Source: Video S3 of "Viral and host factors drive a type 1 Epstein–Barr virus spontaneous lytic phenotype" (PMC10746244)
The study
The authors characterise EBV strains carried by new Burkitt lymphoma cell lines grown from patient tumours, asking how the virus switches between latency and the lytic (virus-producing) cycle. BL720 is one of these lines, infected with a type 1 EBV strain. gp350 is a viral glycoprotein displayed on the surface of lytic cells.

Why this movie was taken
To follow cells after sorting. BL720 cells were stained with an anti-gp350 antibody (72A1), sorted by flow cytometry into gp350-positive and gp350-negative populations and returned to culture; this movie shows the gp350-positive population. No drug treatment is mentioned for these cells. Cells settled into the wells of a 250-µm silicone microcell array in a glass-bottom dish; each field was chosen to encompass a single well, with parts of neighbouring wells visible at the edges. Single greyscale panel, apparently transmitted light; no fluorescent marker is shown. Images every 30 min for 96 h; no printed clock or scale bar.

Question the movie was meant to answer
What happens to gp350-positive cells over four days in culture: do they divide, die, or neither?

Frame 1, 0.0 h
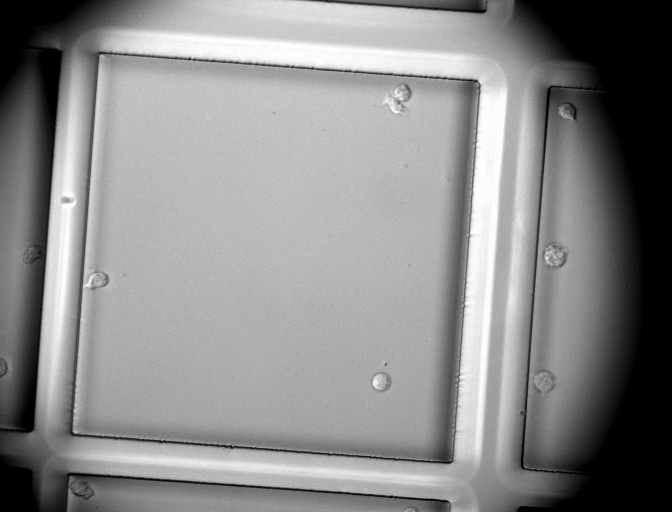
These sorted Burkitt lymphoma B cells are alive-looking and settled at the start of the watch, with at least some polarised. The central well holds four: a rounded cell touching a ruffled partner with pointed processes, a cell with a tapered protrusion against the wall, and a smooth, round cell on its own. The protrusions imply an active actin cytoskeleton, and probably crawling or anchoring, though one frame cannot show movement. Neighbouring wells hold similar cells, one larger and granular.

BL720 cells carry type 1 EBV. In latency, the viral genome persists as an episome copied along with the dividing cell. In the lytic cycle, BZLF1 and BRLF1 activate early genes, viral DNA is amplified, and late genes, including gp350, follow. From other work, gp350 on virions binds CD21 on B cells, and lytic cells often block cell-cycle progression and shut off host gene expression, so death is the usual expectation.

Staining for gp350 at sorting suggests these cells had reached late lytic expression, although virions stuck to latent cells could also stain. Transmitted light reports shape and integrity, not viral state. The well confines cells so each can be followed to division, death or persistence; none is evident yet.

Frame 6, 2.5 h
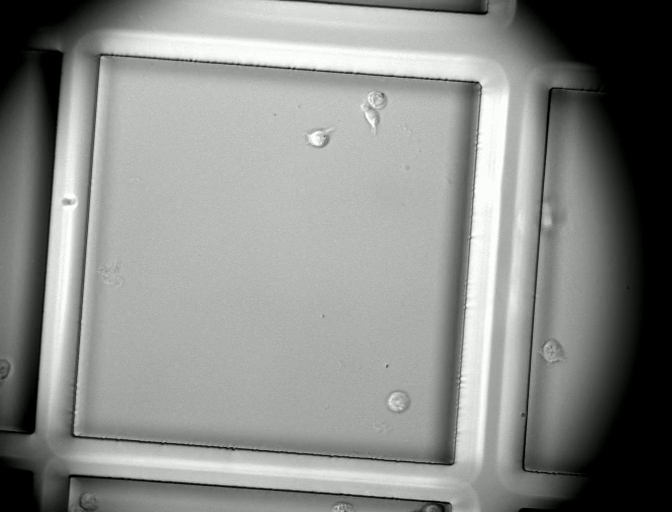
These B cells are migrating, which settles the earlier crawling-or-anchoring question for at least one. The wall cell leaves its side wall and crosses most of the well, throwing out ruffles and processes that change between frames, before turning back and ending near the touching pair. With the well as a 250-µm scale, its path averages roughly 2 µm per minute, plausible for amoeboid crawling driven by actin protrusion and myosin contraction. The lone round cell also shifts by up to about 30 µm and partly returns, but stays smooth and makes no processes. It is therefore probably loose and sliding passively, so some fluid drift exists; the crawler's ruffles and much longer path still point to active migration.

A faint, irregular patch stays near the starting point, probably membrane left behind by the departing cell, though collapse of another cell cannot be excluded. The paired partner repeatedly changes shape, rounding and then elongating, yet keeps contact; adhesion molecules may hold them. By 2.5 h the lone cell looks broader, through flattening, swelling or growth.

No division or clear death occurs. Whatever their lytic state, at least some cells in this gp350-sorted population still have the energy and cytoskeleton to migrate.

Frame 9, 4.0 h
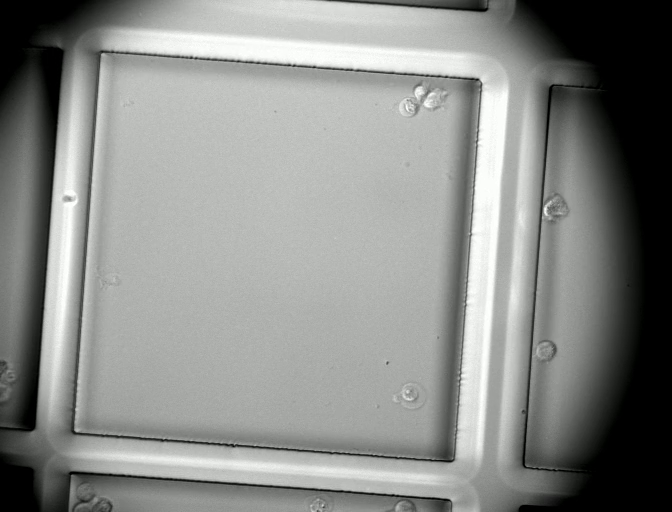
The motile B cells keep crawling and now gather into a three-cell cluster, while the lone cell shows the first change that could be early death. One ruffled cell reaches the well's side wall by 3.5 h, then turns back and joins the round cell and its companion by 4.0 h. The two motile cells may have swapped places around 3.0 h, so the earlier claim of unbroken contact within the original pair is uncertain. B-cell lines often clump through LFA-1 and ICAM-1, which may operate here, but the movie does not report adhesion molecules and EBV can lower ICAM-1 (PMC9101822); chance encounters in a corner could also contribute.

The lone cell pushes out a small projection at 3.0 h, then separates into a compact core within a thin, smooth halo, with a side bleb by 4.0 h. This suggests plasma membrane ballooning away from a condensed cell body as osmotic control fails, although flat spreading remains possible. Lytic infection could be responsible, but so could sorting stress. No division is visible in the central well.

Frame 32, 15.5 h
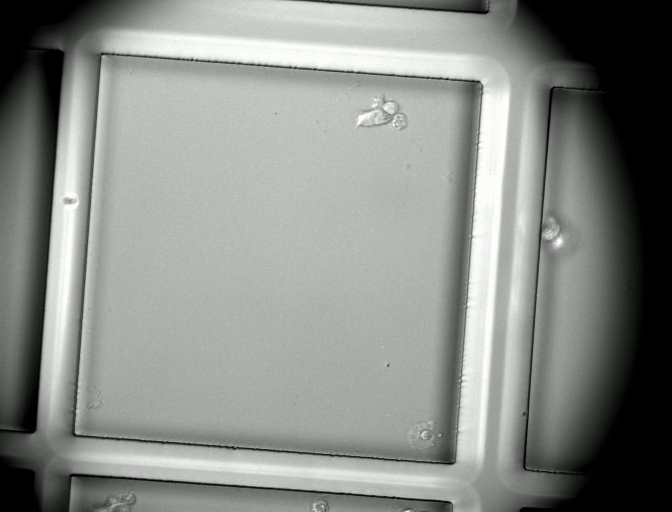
The three clustered B cells travel as a loose unit while the lone cell completes what looks like death. The cluster keeps contact, reaching the corner and then the side wall by 9–10 h, returning to the corner by 12–13.5 h and heading away again. One elongated, polarised cell often extends processes at the edge, so it probably tows its neighbours through cell–cell adhesions, while a second, smaller smooth cell also ruffles at times.

The third member turns coarse and granular much earlier than its companions. It is textured by 5.5 h, granular by about 6.5 h, and thereafter mostly round and carried along. It is probably the round cell of the original pair, already failing or dead, which leaves two clearly motile cells in the cluster.

The lone cell's halo swells to nearly 20 µm around a compact core, then turns ragged and grainy, favouring membrane failure over flat spreading and resembling necrotic rather than classically fragmenting apoptotic death. It drifts along with the faint patch, which slides down the opposite wall and fades. That mobility makes the patch more likely a loose cell ghost than membrane anchored to the glass.

No division is evident in the central well. A neighbouring well shows a new pair at 8 h, but arrival explains it as well as division.

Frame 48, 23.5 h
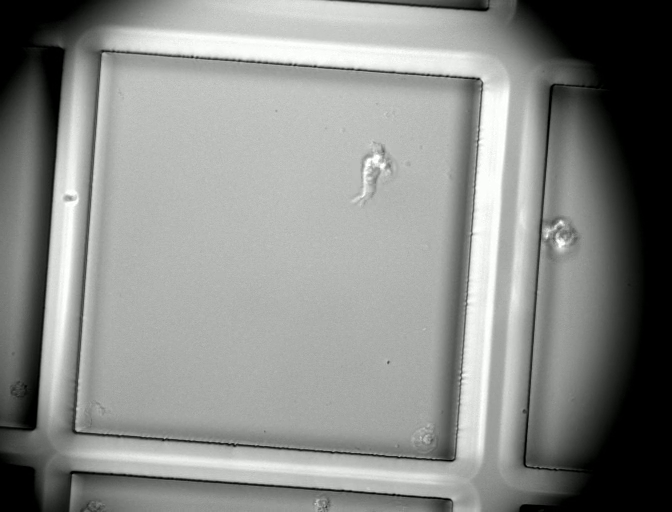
The elongated B cell still dominates the cluster, but a second cell is also polarised, so simple towing by one leader explains only part of the movement. In some intervals the group next appears where the leader's forked or fan-like front pointed, as between 22 and 22.5 h. In others it does not: at 19.5 h the front faces the open well, yet by 20 h the group is back in the corner. Polarity therefore probably turns over faster than the 30-min sampling, with no sign of a steady external cue. Net speed averages about 0.9 µm per minute.

The smooth round companion usually has a small ruffled lobe beside it, joined by a tapered neck at 16.5 and 19 h. This is probably one cell with a round body and an actin-rich front rather than a fourth cell, though a small separate cell remains possible. The granular member stays passive at the edge. By 23.5 h the companions merge into a bright, crowded mass beside the leader, which could be overlap or tighter adhesion.

The dead cell's core and halo look less distinct, and the ghost persists faintly, consistent with slow breakdown. After nearly a day, no division is evident in the central well. Delayed or blocked cycling would fit lytic infection, but so few cells and sorting stress leave that open.

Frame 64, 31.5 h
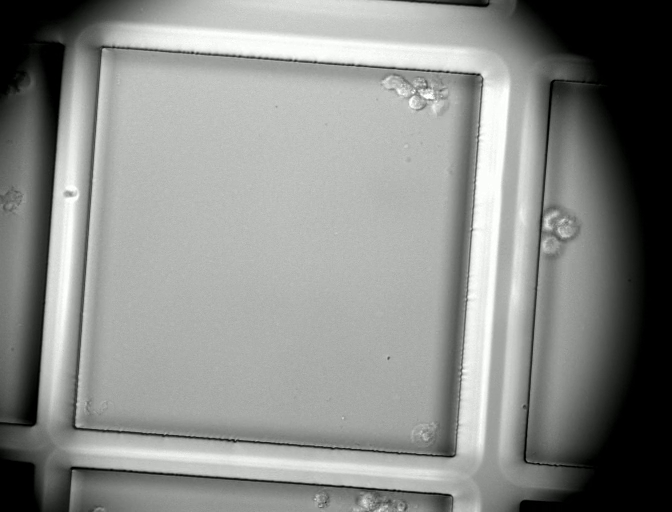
A cell in the motile cluster has probably divided, which weakens the earlier idea of blocked cycling. First the group makes a long excursion, reaching about 150 µm from its corner at 25 h and returning by 27.5 h at about 1.4 µm per minute. At 27 h the large leader is still elongated. At 27.5 h a spherical, granular cell about 17 µm across stands in its place, as expected of mitotic rounding, and by 28–28.5 h two large, elongated cells spread from the same spot beside the small companions. Thirty minutes is short but possible for mitotic exit. Cleavage falls between frames, so respreading that exposed a hidden cell remains a weaker alternative.

The smooth round cell with its ruffled lobe, which can look like two bodies, and the granular member are still there, giving about five bodies where four were countable before. If real, this division means at least one cell sorted as gp350-positive can cycle: it may have carried bound virions, left an incomplete lytic programme, or been a sorting contaminant.

Afterwards the cluster slows to about 0.5 µm per minute near the corner. The small granular cell sits apart at 30 and 30.5 h and is back in contact by 31 h, so adhesion is reversible. The dead cell and ghost persist.

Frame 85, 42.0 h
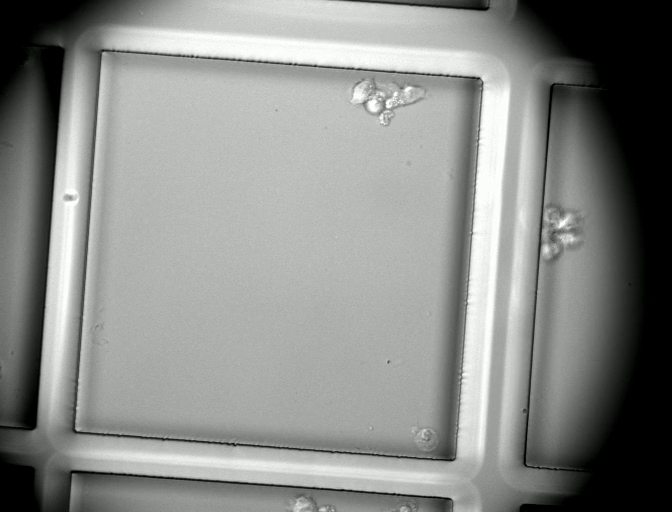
At least two B cells now show strong polarity within the cluster, so traction is shared rather than coming from one leader. At 38.5 h elongated cells point different ways from a core of small, rounded companions, and at 42 h two larger, ruffled cells sit at opposite ends. Opposing pulls would stretch the group and could slow it: frame to frame it averages about 0.6 µm per minute, less than half the rate of its excursion at 24–27 h. It still leaves the corner along the wall, reaching nearly 90 µm away at 34.5–35 h, crosses briefly into the open well at 37 h, is back by 37.5 h and heads out again by 42 h.

The extra polarised cells fit the suspected division well, although an original companion regaining motility would look similar. About five bodies remain countable at 42 h, with no mitosis or new death clear. The small granular member moves around the cluster's edge from frame to frame, consistent with loose, reversible adhesion of a passive body.

The dead cell keeps its core and halo, and the ghost drifts back along its wall, supporting loose debris.

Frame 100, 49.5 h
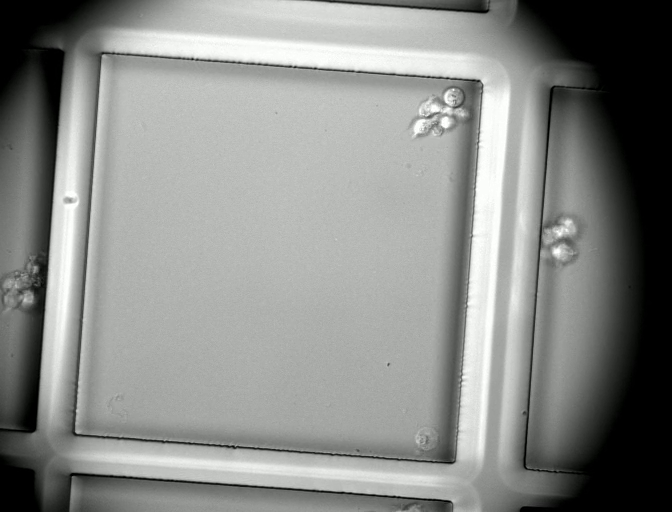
Cells in the cluster now round up and respread, so a rounded cell is only a weak candidate for a second division. At 44.5 h two large cells pull at roughly right angles. At 45 h one cell is a smooth sphere about 16 µm across and another is nearly as round, yet by 46.5 h tapered, process-bearing cells again surround the group. A smooth sphere of about 13–14 µm is present again at 48 h, two round cells are visible at once at 49 h, and one sits nearest the corner at 49.5 h. Rounding fits mitosis, where cortical tension and osmotic swelling replace crawling polarity, but cells taking turns to retract would look the same; mitotic delay, lytic arrest or early death also remain possible. No cleavage is seen.

The cluster moves more than 90 µm from the corner by 43 h and returns by 44.5 h at about 0.8 µm per minute. It then stays close, apart from a short excursion near 47.5 h. Long, branched processes extend in different directions at 47 h, supporting competing traction that holds the group in place, perhaps with the corner's help.

About six bodies are now countable, though overlap makes growth uncertain. The dead cell persists, and the ghost drifts further along its wall. A clump enters view in a neighbouring well, so migration there continues too.

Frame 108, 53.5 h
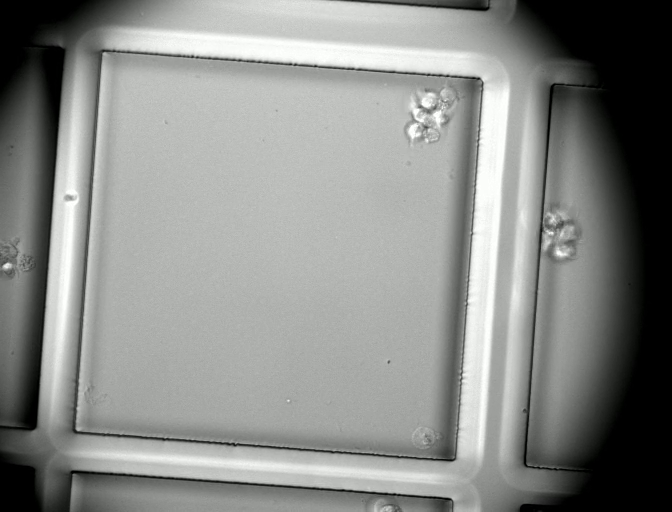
The cluster stays near its corner, but its B cells keep reorganising, in keeping with competing traction rather than paralysis. Net movement falls to about 0.2 µm per minute while shapes change in every frame. At 52 h, polarised cells extend tapered processes from opposite ends of a stretched group. At 52.5 h the group opens enough to show four large cells radiating from a shared centre, with a smaller, granular one beside them. By 53.5 h they have drawn back into a compact mass, probably as protrusions retract and adhesions pull neighbours together.

The suspected second division remains unproven. Smooth spheres about 13 µm across stand out at 49.5 and 51 h, but at 50 h the likeliest match looks less regular, and by 51.5 h no such sphere is evident. Mitotic exit would fit, yet a cell respreading or shifting within the pile would look the same, and no cleavage or obvious daughter pair is visible. Six or perhaps seven bodies can be counted at 53.5 h, but with this overlap the opened view at 52.5 h is the safer count.

No new death is clear in the well. The dead cell persists, and the ghost shifts back and forth like loose debris.

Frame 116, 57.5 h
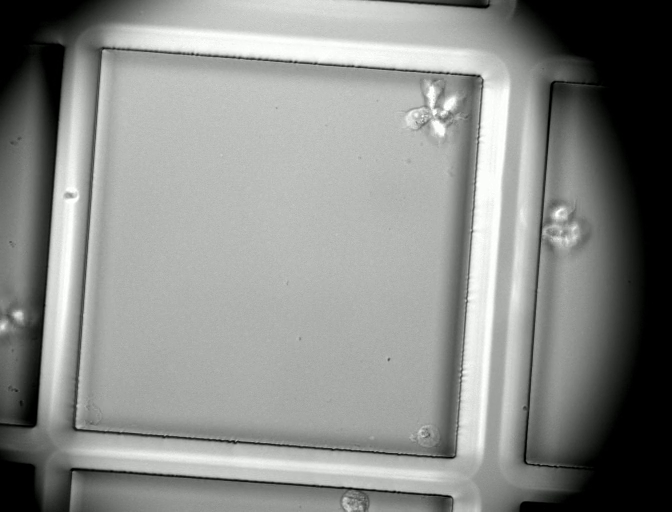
The clustered B cells open into a looser rosette, which makes them easier to count and strengthens the case for earlier division. Four large cells can be separated at 55, 56.5 and 57.5 h, with one small granular body among or beside them. The early cluster showed only two non-granular cells plus the granular one, and no cell was seen entering, so two divisions are the simplest explanation. The previous count of six or seven should not be read as further growth.

The granular body, about 10 µm across, lies outside at 56 h, touches the group at 56.5 h, is left behind again at 57 h as the cells shift about 20 µm away, and is no longer separate by 57.5 h. This suggests a declining or dead cell repeatedly dropped and picked up by adhesion.

A narrow bridge links two bodies at 56 h. By 56.5 h the large cells taper as similar stalks to a shared centre, so stretched contacts between neighbours explain it better than late cytokinesis. No cleavage is seen. The dead cell and fainter ghost remain.

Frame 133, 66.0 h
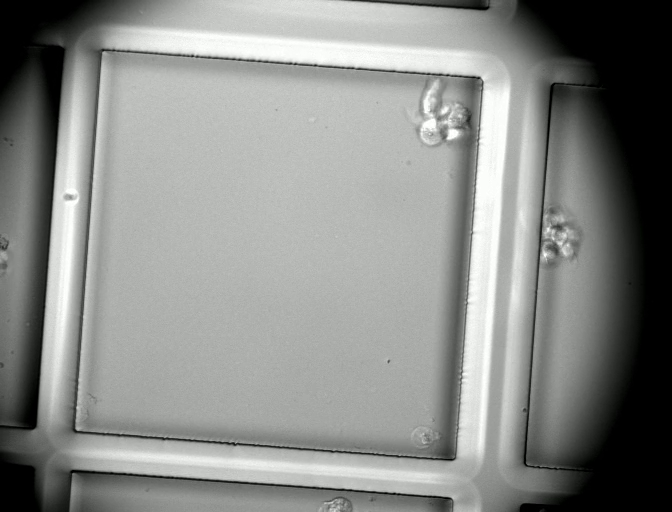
The clustered B cells are holding their corner rather than roaming, apart from a brief excursion of about 20 µm at 61–61.5 h, while each keeps rebuilding its shape, so competing traction still seems to cancel out. Three tapered cells radiate from a shared centre beside a rounder one at 60.5 h. By 63 h the group has drawn into a few overlapping lobes, and it then opens again with processes reaching toward the walls.

A large, smooth, round cell of about 14–17 µm can be found in most frames from 60 to 66 h, changing position as the cluster turns. If it is one cell, six hours is far too long for a normal mitosis, so persistent rounding, mitotic or lytic arrest, or several cells rounding in turn fits better. Four or five bodies are countable throughout, so no division is shown here.

The neighbouring wall-hugging cluster goes from about four lobes near 60 h to six or seven by 66 h, with no cell seen approaching in the visible strip. Division is the likelier reason, although much of that well lies out of view. In another neighbouring well, motile cells pass a nearly stationary granular body. The dead cell persists, and the ghost drifts and collapses into wisps.

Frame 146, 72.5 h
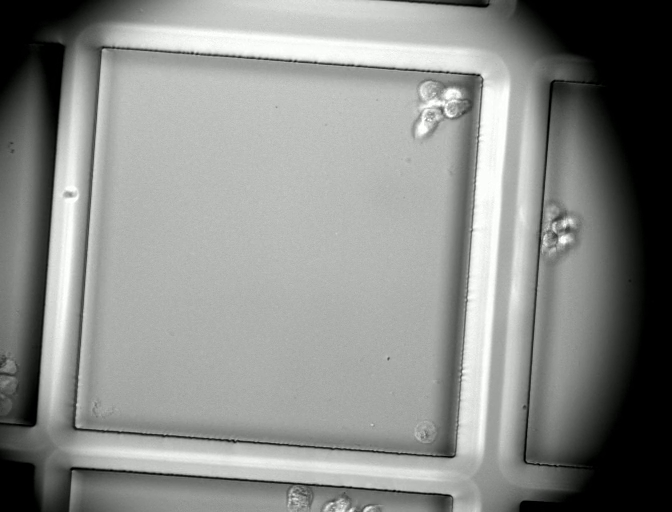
The clustered B cells stay anchored near their corner and keep remodelling, so they remain energetically competent after three days. One draws out a long trailing process at 67 h; by 68–69 h tapered cells reach into the corner while rounder neighbours hold the centre, and at 72.5 h the group opens into about five separable bodies. Protrusions form and retract within an hour or so, consistent with unstable actin polarity held in check by cell–cell adhesion.

A large round cell, up to about 16 µm across, is still present in many frames, which continues to argue against a single ordinary mitosis. At 68 h it touches a second, smaller round cell. They could be daughters, but the count stays near five and no cleavage is seen, so rearrangement is the simpler reading.

In neighbouring wells, motile cells gather toward a corner in one and approach a granular, slowly shifting body in another. The dead cell persists. The ghost had not collapsed for good: it reappears as a rounded patch from 67 h, so the wisps were probably folded membrane.

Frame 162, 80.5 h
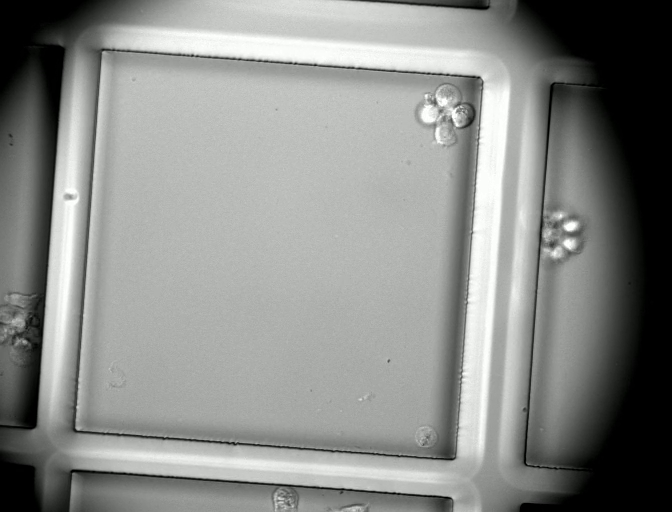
The clustered B cells stop projecting and round up together, which probably reflects a shared swing in polarity rather than several mitoses. They are fairly rounded at 74 h and extend tapered, ruffled processes in different directions from 75 to 78 h. By 80.5 h four large cells, about 15–17 µm across, sit in a compact rosette with a small granular body at its edge. Retraction of actin protrusions while cell–cell adhesion holds would give this shape.

One cell looks compact and sharply rimmed at 78.5–79 h but has no clear match at 80.5 h. It may have ridden higher in the pile, though condensation before death remains possible. With four large cells and one granular body still countable, as at 57.5 h, there is no sustained growth, and no cleavage is visible.

The neighbouring wall-hugging cluster remains crowded, with about six lobes at its rim by 80.5 h. A clump moves into view in another neighbouring well, showing that migration continues there. The dead cell and ghost persist.

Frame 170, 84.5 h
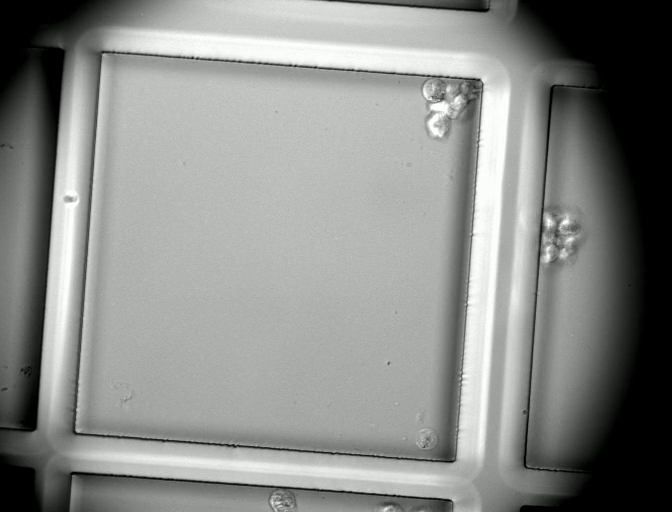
The clustered B cells stay mostly rounded for about another hour and a half, then resume pulling, which supports a reversible swing in shape rather than several mitoses. Four smooth, large cells form a tight group at 81–82 h. The group stretches by 82.5 h, partly draws together at 83–84 h, and by 84.5 h sends narrow processes into the corner while one round cell stays behind at the wall. Actin protrusion probably restarts in some members while adhesions hold the others, so the cluster changes shape with little net travel.

The small granular body, not distinguishable at 81 h, is back at the edge at 82 h, so overlap alone can change the count. The five or six bodies at 84.5 h therefore do not establish growth, and no cleavage or clear new death is seen.

In neighbouring wells, one clump migrates out of view by 84 h, while another keeps rearranging against its wall. The dead cell and ragged ghost persist.

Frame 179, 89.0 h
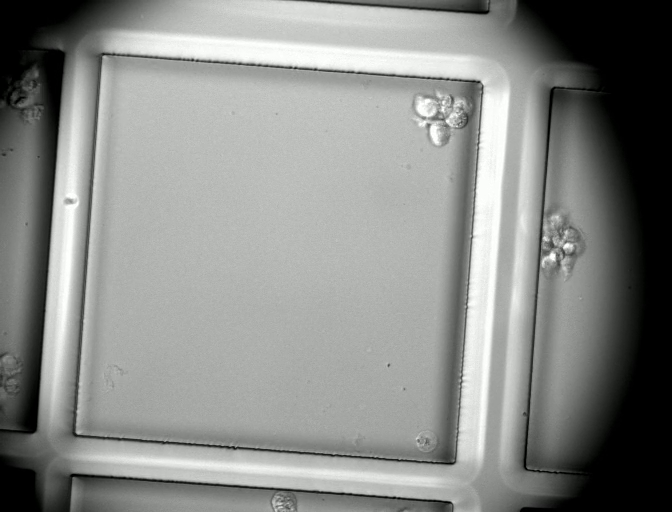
The clustered B cells remain motile and adhesive, while one large member fails and comes away from them, the clearest new death in this well since the first hours. At 85.5–86 h it is spherical and about 16 µm across beside the wall; by 87 h it is lumpy, coarsely granular and nearer 12–14 µm, which suggests apoptosis. It is a new casualty rather than the older granular body seen again, because at 88.5 h that smaller body is still on the cluster while this one lies in the corner. By 89 h it is no longer separate, probably picked up again by adhesion.

With it outside, about three large cells and the small granular body remain, so the four large cells counted since the middle of the watch have become three. They move about 20 µm between 87.5 and 88 h, extending processes, then return. No cleavage is seen.

The neighbouring wall-hugging cluster shows more separable bodies, through division, arrival or spreading, and moving clumps re-enter another well. The original dead cell and ghost persist.

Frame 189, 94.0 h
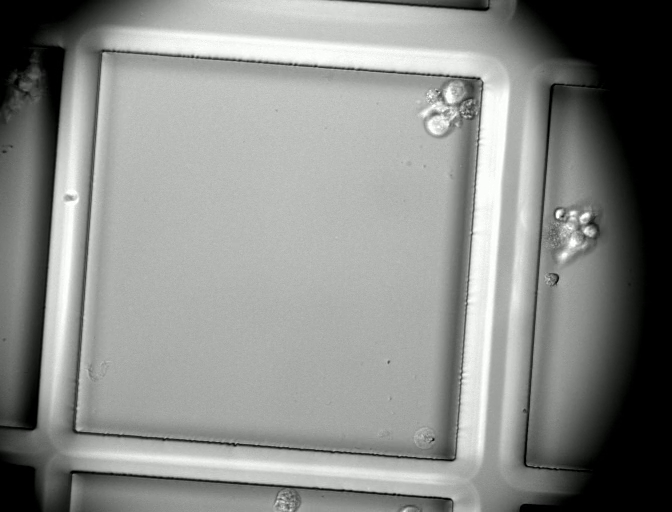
Death is now the main event in the central well, where the large cell that failed around 86 h stays a coarse, passive body. Two granular bodies are visible together at 90.5 and 94 h, one the small older remnant. The larger, about 14 µm across and coarsely speckled, sits alone at the wall from 91 to 92 h and is probably the one back in contact by 94 h, consistent with an adhesive corpse being picked up and dropped. About three other cells remain, two large and smooth and one extending processes between them, so some actin activity persists without net growth or visible cleavage.

The neighbouring cluster loses cells too but does not collapse: a swollen, grainy cell at 93 h becomes a diffuse patch by 94 h, suggesting membrane failure, and a small granular body lies apart from 92 h, while six or so bright, intact-looking cells remain. Lytic infection could drive these deaths, but crowding or four days' confinement could too. The original dead cell and ghost persist.

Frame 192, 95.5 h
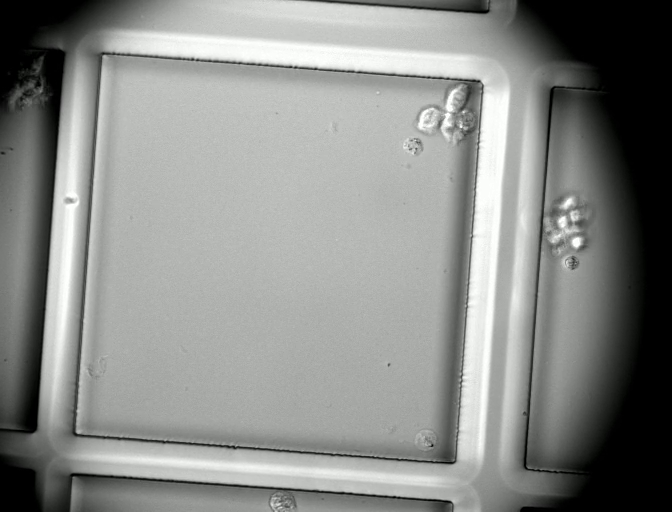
The surviving B cells still crawl as a cluster at the end of four days, and once more shed a granular, probably dead companion. They leave the corner along the wall by 95 h and are back by 95.5 h, covering about 20 µm per half hour, so their contractile machinery still works. The return leaves a coarsely speckled body, about 12 µm across, outside the group, as expected of a passive corpse held by weak adhesion. Four cells remain together; the one nearest the side wall looks grainy and is probably the cell that failed around 86 h, though a live cell overlapping it is possible.

In the neighbouring cluster the diffuse patch is still visible at 94.5 h and no longer distinct by 95.5 h, dispersed or covered by cells, while the small granular body shifts toward the group.

No cleavage is seen. Over the whole watch, this well shows a lone cell dying within hours, a clustered member turning granular early, and a third death near 86 h. The two other founders gave four large cells by mid-watch, implying about two divisions, and roughly three survive. Shape alone cannot assign any of them to latent or lytic infection.

